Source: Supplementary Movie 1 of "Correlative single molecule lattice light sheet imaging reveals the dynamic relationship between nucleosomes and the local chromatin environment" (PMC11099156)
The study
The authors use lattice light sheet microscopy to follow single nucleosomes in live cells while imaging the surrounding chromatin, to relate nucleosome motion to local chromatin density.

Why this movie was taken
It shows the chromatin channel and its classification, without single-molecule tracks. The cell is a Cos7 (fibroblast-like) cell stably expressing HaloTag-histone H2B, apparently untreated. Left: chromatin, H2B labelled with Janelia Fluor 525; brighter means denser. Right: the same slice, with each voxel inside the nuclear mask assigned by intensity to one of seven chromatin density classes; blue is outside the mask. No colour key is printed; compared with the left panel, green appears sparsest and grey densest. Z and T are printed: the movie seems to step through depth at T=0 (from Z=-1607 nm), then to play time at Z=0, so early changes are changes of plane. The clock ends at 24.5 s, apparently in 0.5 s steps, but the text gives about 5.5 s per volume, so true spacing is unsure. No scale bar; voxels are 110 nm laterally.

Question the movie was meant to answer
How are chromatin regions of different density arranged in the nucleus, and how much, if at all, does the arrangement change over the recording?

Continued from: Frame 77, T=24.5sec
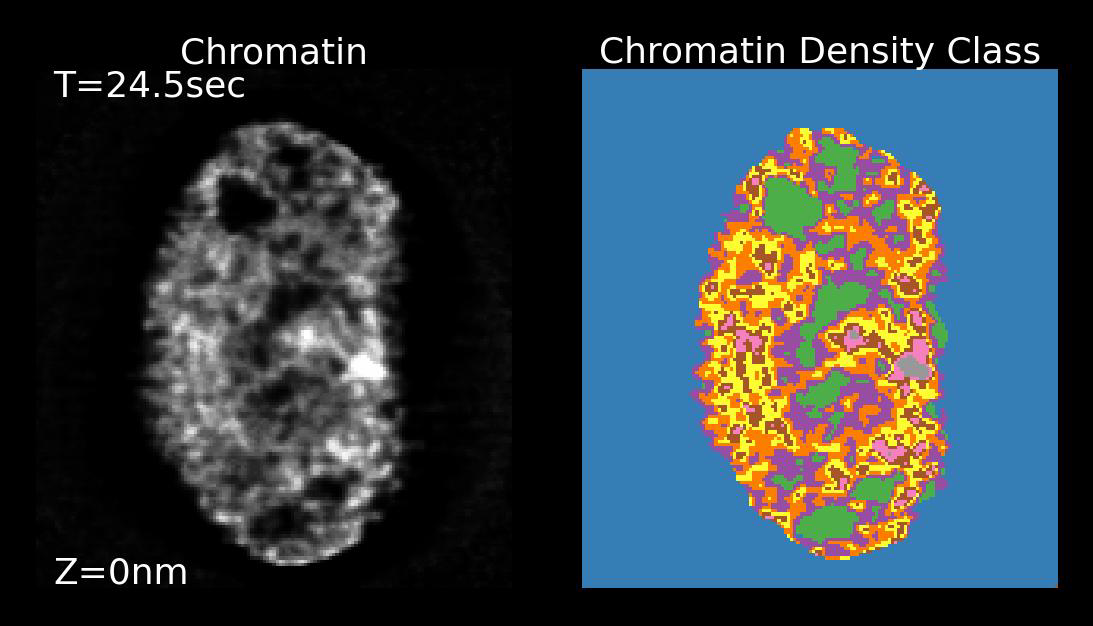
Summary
H2B-JF525 reports how tightly nucleosomes are packed. In this interphase Cos7 nucleus, chromatin forms a graded network in which compact cores sit inside progressively looser shells, around H2B-poor pockets that are probably nucleoli or interchromatin space. At T=0 the scan covers Z=-1607 to 1072 nm, partly repeated from one stored volume, so those changes are depth. It shows a dense mid-nuclear band and edge patches near the first plane, compact interior and flank foci at middle depths, and large pockets near both poles deeper in. The two end planes are brighter overall, so some of their extra density is probably optical.

From T=0 to 24.5 s at Z=0, the main foci travel together by about 1 to 1.4 µm along the nucleus's long axis. The nucleus also tilts and moves in depth: by the end its lower part matches planes about 0.7 µm toward negative Z, its centre about 0.3 µm, and its upper pole about 0.1 µm. Density swings at T=1.0, 4, 16, 19 and 22 follow these movements, so the plane probably shifted through persisting domains. Companion movies spend 0.5 s per plane, so with eleven planes the series more likely lasts about 4.5 min.

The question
The movie answers this partly. The arrangement is clear: dense classes form compact cores at the edge and inside the nucleus, intermediate classes enclose and link them, and the sparsest class forms pockets and channels (Z=-1607 to 1072 nm, T=0). Dense chromatin is not only peripheral.

Over minutes the coarse arrangement is stable. The interior, upper and lower flank foci keep their mutual spacing to within about 0.5 µm (T=0 to 24.5). The small focus and the lower flank core are lost and the large lower pocket mostly fills, but the lower end of the nucleus has moved out of its starting plane, and the small focus reappeared when the plane jumped back at T=16.0. The swap of the two densest classes at T=5.0 is a labelling error. Fine intermediate classes reshuffle, but one slice cannot separate local fibre motion from nuclear displacement, tilt or noise.

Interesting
First, H2B spots lie inside the two large pockets at Z=804 nm, and the lower one meets the wall deeper in. They could be rDNA or condensed strands entering nucleoli from the surrounding shell, as described in HeLa and KB cells (PMC5708645). I am moderately sure of the structure but unsure of its identity. Labelling fibrillarin or nucleophosmin with rDNA FISH would test this.

Second, compact chromatin curls around a small H2B-poor hole near one flank at Z=804 nm, seen from 536 to 1072 nm. It could enclose a nuclear body or small nucleolus. My confidence is low, because axial blur may extend it. PML, coilin and nucleolar markers would distinguish these.

Third, the dense patch beside the large upper pocket fades at T=2.5 to 5.5, returns, and vanishes again at T=19.0, while the upper flank focus tends to be largest when that patch is weak. The nucleus seems to rock in steps, most clearly at T=15.5 to 18, on top of a steady drift. Cytoskeletal forces could drive this, but so could stage drift. I am fairly sure of displacement, not its cause. Tracking whole volumes with fixed beads, then comparing fixed cells and cells with disrupted actin or microtubules, would separate these and expose the remaining chromatin motion.

